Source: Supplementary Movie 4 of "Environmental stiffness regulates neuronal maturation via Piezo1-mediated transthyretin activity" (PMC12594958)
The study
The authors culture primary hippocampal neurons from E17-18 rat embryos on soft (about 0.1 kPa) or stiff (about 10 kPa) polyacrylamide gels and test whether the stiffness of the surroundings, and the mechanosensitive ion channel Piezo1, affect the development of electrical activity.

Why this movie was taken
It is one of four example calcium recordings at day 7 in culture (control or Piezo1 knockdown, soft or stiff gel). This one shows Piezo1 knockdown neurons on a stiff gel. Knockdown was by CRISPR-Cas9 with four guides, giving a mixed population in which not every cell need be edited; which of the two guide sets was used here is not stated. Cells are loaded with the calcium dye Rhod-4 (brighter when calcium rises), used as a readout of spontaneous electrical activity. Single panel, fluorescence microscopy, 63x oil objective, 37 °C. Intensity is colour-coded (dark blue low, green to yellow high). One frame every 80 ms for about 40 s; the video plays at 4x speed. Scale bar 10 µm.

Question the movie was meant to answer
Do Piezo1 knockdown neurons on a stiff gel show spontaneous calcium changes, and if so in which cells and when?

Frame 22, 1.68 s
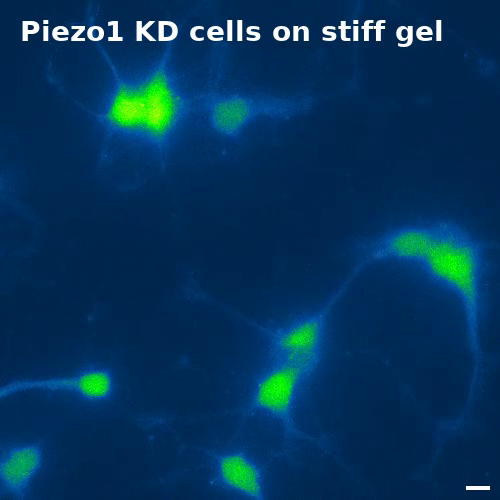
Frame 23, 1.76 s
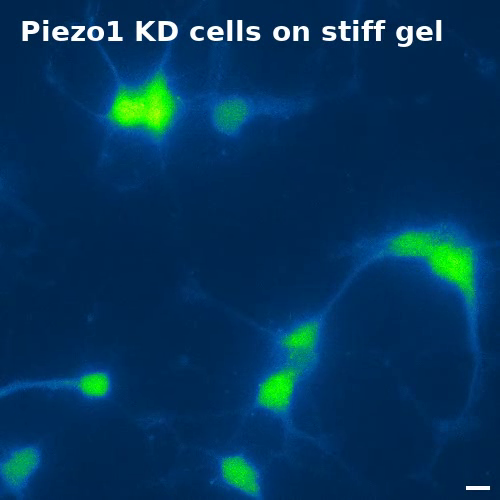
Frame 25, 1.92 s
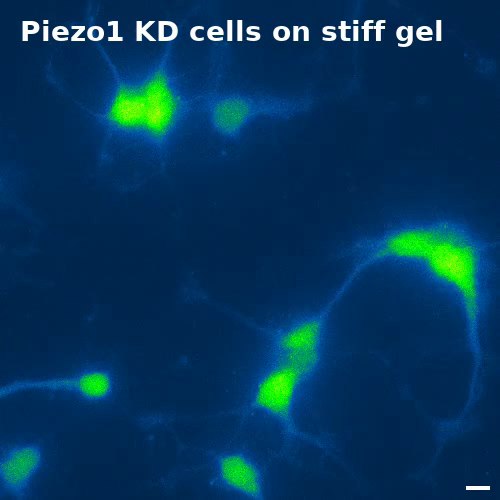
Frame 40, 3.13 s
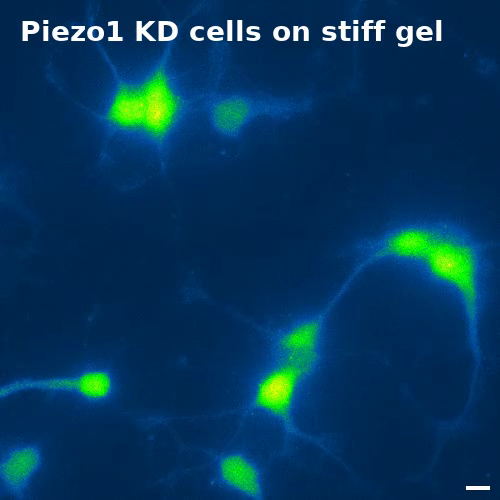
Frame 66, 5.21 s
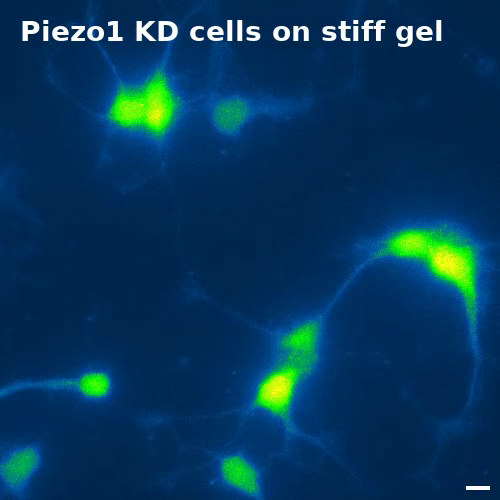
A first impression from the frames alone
Three neurons on separate schedules share a minimum interval of about 3.2 to 3.4 s. Seen: from the onsets in the notes, the intervals are about 3.2, 3.5, 3.6, 6.9, 6.3, 4.2 and 6.1 s in the outer cell; 3.4, 3.4, 4.5, 3.4, 10.1, 5.4 and 3.6 s in the inner bright cell; and 3.7, 3.9, 3.4, 4.9, 4.8 and 5.0 s in the isolated neuron. None of the 20 intervals is shorter than about 3.2 s, yet the cells rarely fire together. Random firing at these mean rates should give some short intervals. Known: calcium-dependent slow afterhyperpolarization in hippocampal CA1 neurons typically lasts 1 to 5 s (PMC8730529). Inference: each cell may be a slow pacemaker that waits for its own potassium current to decay, with no shared drive needed. Small spikes riding on a loaded soma could be missed, which would create a false floor.

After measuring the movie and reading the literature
Neurons pause at least 2–3 seconds between bursts
Three young neurons in this film wait at least about 3.3 seconds between calcium bursts, but the most active cells in two of the paper's other films wait as little as 2.2 and 2.8 seconds, so the pause looks like ordinary recovery between bursts and not a fixed delay special to these cells.

The cause is untested: no blocker or patch recording addresses it, so only the timing is shown here. In the Piezo1 knockdown, stiff-gel movie three neurons show repeated step-like calcium rises with slow declines. All 20 of their intervals are at least 3.29 s, matching the first reader. Seven of ten traced cells fired more than once and none has a shorter interval than about 3.2 s, but four of the seven fire as one group.

The gap is not made by the detector. Full-size events injected 0.8 to 3 s after real ones were always recovered in the three cells; half-size events often were not in two of them. A more sensitive filter found no weak events inside their gaps. One apparent 0.4 s interval fades with distance from a neighbour that flares then. Under random spacing, minima this long have probabilities of 0.001 to 0.003 per cell.

The special value fails elsewhere. The most active control cell on soft gel goes down to 2.81 s and the most active knockdown cell on soft gel to 2.24 s; 6 of their 13 intervals are under 3.2 s. Both still lack very short gaps. Control cells on stiff gel are silent, 0 of 11, so the key comparison is missing. What repeats, in one cell per movie, is a seconds-long recovery after each event, not a shared 3.2 to 3.4 s clock.

On mechanism, the three cells do not fire together above chance, which fits separate schedules. Yet the outer cell of the touching pair belongs to a local group: 6 of 6 and 4 of 4 events in two neighbours follow it within 0.32 s, so its rhythm may come from a circuit. Calcium-activated potassium current remains possible. Event size does not predict the following wait once order in the recording is removed (rho -0.13, p 0.51); the raw negative correlation was confounded. Rises of 0.1 to 0.4 s could hold several spikes (inference), and day-14 control patch traces show spikes closer together, so the floor is between calcium events.

The paper scores cells only as active or not, though its example traces show similar repeated transients. The nearest known result is the refractory period of bursts in cortical cultures; related afterhyperpolarizations are known in hippocampus. This is a real but ordinary feature, from three cells in one field.

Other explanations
1. Slow calcium-dependent afterhyperpolarization in each cell (the reader's version), 0.3, untested by blockers. For: known to last seconds. Against, weakly: larger events are not followed by longer waits. The raw within-cell correlation is even negative (rho -0.64, p 0.0005, 5 cells in 3 movies), but once order in the recording is removed it vanishes (partial rho -0.13, p 0.51). So the data neither support nor refute it; brightness may also be compressed by dye or display.
2. Small-network refractoriness (synaptic depression, GABA-B inhibition), 0.4. For: D (6/6) and G (4/4) events follow E at 0.08–0.32 s, and such refractoriness is published. Against: B and J show the gap without partners locked to them here; off-field partners cannot be excluded.
3. Missed small events give a false floor, about 0.1. For: half-size injections are poorly detected in B and J. Against: the sensitive filter finds none in the gaps of E, B or J.
4. Chance: below 0.02 for refractoriness as such, about 0.5 for the exact agreement at 3.3–3.4 s.
5. Display, frame or illumination artefact, below 0.03: no duplicate frames, cells step independently, background varies by under 3 units.

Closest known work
Nearest: PMC3795681 (opened): cultured cortical network bursts fit a Poisson-with-refractory-period model, CV about 0.5, adaptation timescale 2–8 s. Same: gap enforced after each burst. Differs: network-wide bursts, mean intervals 20–30 s, GABA-A blocked. Left as new: only that single, mostly unsynchronised day-7 hippocampal neurons on gels, including Piezo1 knockdown, show such a gap.
PMC5808224 (opened): model of adaptive oscillatory neurons; cites work that most cultured hippocampal pyramidal neurons are self-sustaining oscillators. Differs: theory, synchronised networks.
PMC5487389 (opened): neonatal CA3 bursts end in an afterhyperpolarization with calcium-activated potassium (citing Sipila 2006, not opened) and GABA-B parts. Differs: slice, population events.
PMC8730529 (opened): review of the slow afterhyperpolarization, about 3–20 s and up to 30 s in CA1. Differs: evoked, more mature cells.
PMC1857824 (opened): 11% of hippocampal culture neurons have a periodic interval peak. Differs: period 0.28 s.
PMC9917029 (opened): calcium events at about 0.14 Hz in hippocampal culture, amplitude tracking spikes per burst. Differs: no interval floor in passages read.
PMC10968310 (seen in search 30, not opened): Piezo1 drugs change cortical firing rate.

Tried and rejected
A 0.4 s interval in B: neighbour A's light or neurites. Shared drive among E, B and J: no excess coincidence. Floor specific to knockdown or stiff gel: the most active cell in each soft-gel movie shows a gap too, and a shorter one. D, F and G as independent support: they fire with E. My own first argument against the potassium-current idea, that larger events precede shorter waits: withdrawn, since it disappears after removing order in the recording. Secondary ROIs in the soft-gel movies (for example 2.4–2.6 s in one KD soft ROI) were not used for the floor because they share steps with brighter neighbours.

